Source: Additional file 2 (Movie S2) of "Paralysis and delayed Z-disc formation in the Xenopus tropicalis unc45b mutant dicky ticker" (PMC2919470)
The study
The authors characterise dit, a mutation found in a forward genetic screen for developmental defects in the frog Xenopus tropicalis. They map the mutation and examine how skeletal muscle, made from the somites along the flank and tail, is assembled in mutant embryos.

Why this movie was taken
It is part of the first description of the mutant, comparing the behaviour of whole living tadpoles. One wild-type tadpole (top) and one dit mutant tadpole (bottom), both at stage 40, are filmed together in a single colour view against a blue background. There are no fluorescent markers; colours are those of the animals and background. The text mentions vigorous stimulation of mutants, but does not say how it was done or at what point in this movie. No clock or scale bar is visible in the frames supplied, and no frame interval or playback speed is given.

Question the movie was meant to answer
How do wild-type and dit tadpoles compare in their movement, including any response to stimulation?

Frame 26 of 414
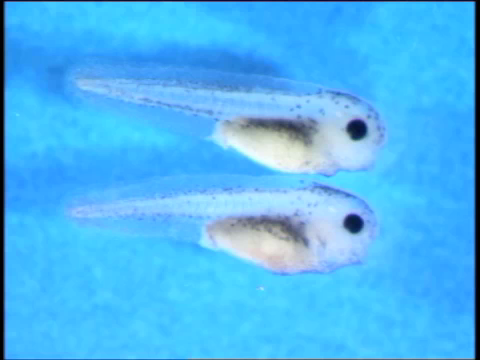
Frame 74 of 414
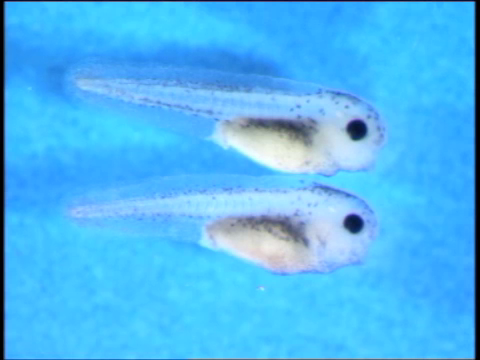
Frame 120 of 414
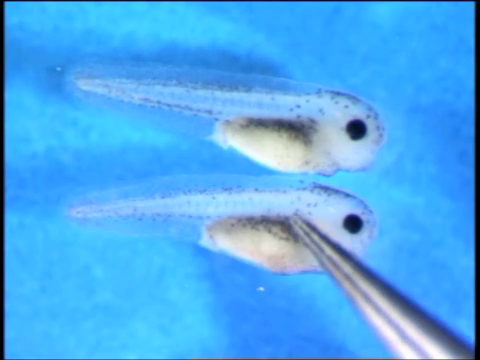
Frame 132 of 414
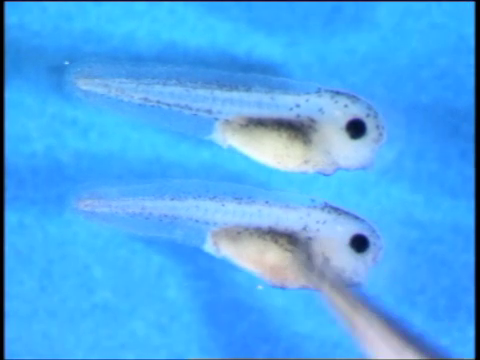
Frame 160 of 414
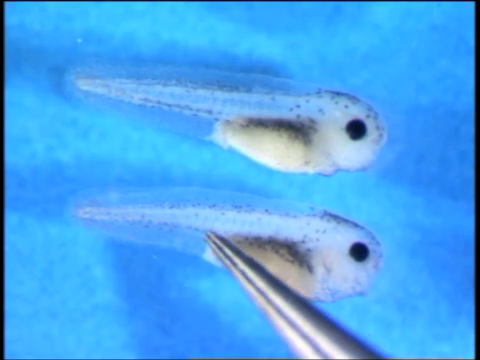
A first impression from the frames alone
The mutant seems to lack a heartbeat as well as swimming, before any stimulus. The notes record a pulse at the wild type's heart about once every 17 frames, with slight head rocking, and no matching pulse in the mutant's chest. The background frames this movie around swimming behaviour, but an embryonic heart beats without nerve drive. If both striated muscles fail, contraction itself becomes a likelier fault than the touch circuit or neuromuscular synapse. A very weak beat could be lost at this scale.

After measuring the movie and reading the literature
Paralysed mutant tadpole also has no visible heartbeat
Before anyone touches them, the normal tadpole's chest pulses with its heartbeat while the mutant's shows no pulse we can detect, which the paper itself already reports and traces to a faulty muscle-myosin helper protein.

The first reader noticed that, before any touch, the wild-type tadpole has a rhythmic pulse in its chest and the dit mutant does not, and reasoned that if heart and swimming muscle both fail the likelier fault is contraction itself. Both parts hold up, and both are already in the source paper.

In Movie S2 the wild type has one small moving spot on the ventral bulge behind the throat, where the heart lies. It brightens and dims about every 17.7 frames and the head rocks with it (r about 0.8). The same measurement over the mutant chest finds 0.53 units, against 1.86 for the wild-type heart and 0.44 for the mutant's own belly; the residue is poorly locked to the pulse. Pasting the wild-type signal into the mutant chest shows that a beat a quarter as strong would be seen and one below about 15% could be lost.

Some measurements do not help. The window holds only two and a half beats. The mutant's head also moves slightly, with weak correlation to the wild-type pulse, but so do both bellies, which suggests shared motion of camera or water. Later mutant frames, after it has been pushed, drift too much: 390-413 give 0.84 over 1.4 cycles, which settles nothing.

Movie S1 settles most of this. Over about nine beats the wild-type heart gives 3.69, and the mutant chest at most 0.30 at periods from 10 to 30 frames, no more than background at 0.34; each half of the movie agrees. A pasted beat of 10% is detectable and 5% is marginal. So the pulse is seen in 2 of 2 wild-type recordings and in 0 of 2 mutant ones. That is one animal of each kind per movie, so the general claim rests on the paper.

The paper says homozygotes lack a heartbeat and are paralysed, and argues for defective muscle over aberrant innervation. The mutated gene, unc45b, encodes a myosin chaperone expressed in heart and somites; muscle myosin falls, and morpholinos reproduce the loss in 42/49 and 32/34 embryos. Zebrafish mutants and human knockout heart cells do not beat either, while the muzak frog, with faulty cardiac myosin, has no heartbeat but swims.

Untested are the sarcomeres of the dit heart, since every stained image is of skeletal muscle, and whether the silent heart still fires electrically. Neither movie can answer these. The finding is real, sensibly interpreted, and already reported.

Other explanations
(1) A weak dit beat below detection (under ~15-25% of wild type in S2, ~5-10% in S1), ~0.1, compatible with the main explanation. Some myh6 morphants, not muzak mutants, twitched faintly. (2) Pose, skin or oedema hides the dit heart: ~0.03. The dit chest is seen in profile in both movies. In S1, dit ventral-edge columns 260-290 move at most 0.15 px at 20.3 frames against up to 0.81 px at the wild-type chest; other dit columns locked on the wrong edge in part and are not relied on. (3) Codec, lamp or camera motion makes the wild-type pulse: rejected; focal, far above belly and background, recurs in S1. Small shared motion is real but tiny. (4) Nerve or synapse fault alone: does not stop an embryonic heart (established knowledge), ~0.02. (5) Failed pacemaker or excitation as a further fault: not tested, ~0.05.

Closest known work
Nearest: PMC2919470 (opened; the source), same mutant, same finding, same inference. What is left as new is only a measured trace in Movie S2 and a detection limit. PMC2786259 (opened): X. tropicalis muzak (myh6), no heartbeat but swims normally; dit loses both. PMC3492250 (opened): zebrafish unc45b mutants, paralysed and no cardiac contraction; same gene, other species. PMC10362501 (opened): UNC45B-knockout human cardiomyocytes do not contract; same gene, cell culture, heart-cell sarcomeres imaged. PMC4676352 (opened by keyword passages): contraction needed for Z-disc maturation in X. tropicalis; not about the heart. PMC4668643 (search result only): zebrafish unc45b transcriptional response.

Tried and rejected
Large-box mean brightness over the chest was too coarse. Eye displacement as a beat detector: strong in wild type but partly shared by dit and both bellies, so not used as proof of absence. Weak 17-20 frame power in dit chest (0.5): at the yolk edge, matches belly, poorly phase-locked, read as texture/codec noise. Late dit frames 236-255, 381-410, 390-413: drift or forceps; the last gives 0.84, inconclusive. A 41-frame peak in one S1 dit pixel was best of thousands and is not above yolk at that period. A 5-frame S1 dit peak (0.47) also appears in wild-type heart (0.41) and dit belly (0.44), so it is shared jitter. Edge tracking in S1 failed on some dit columns.

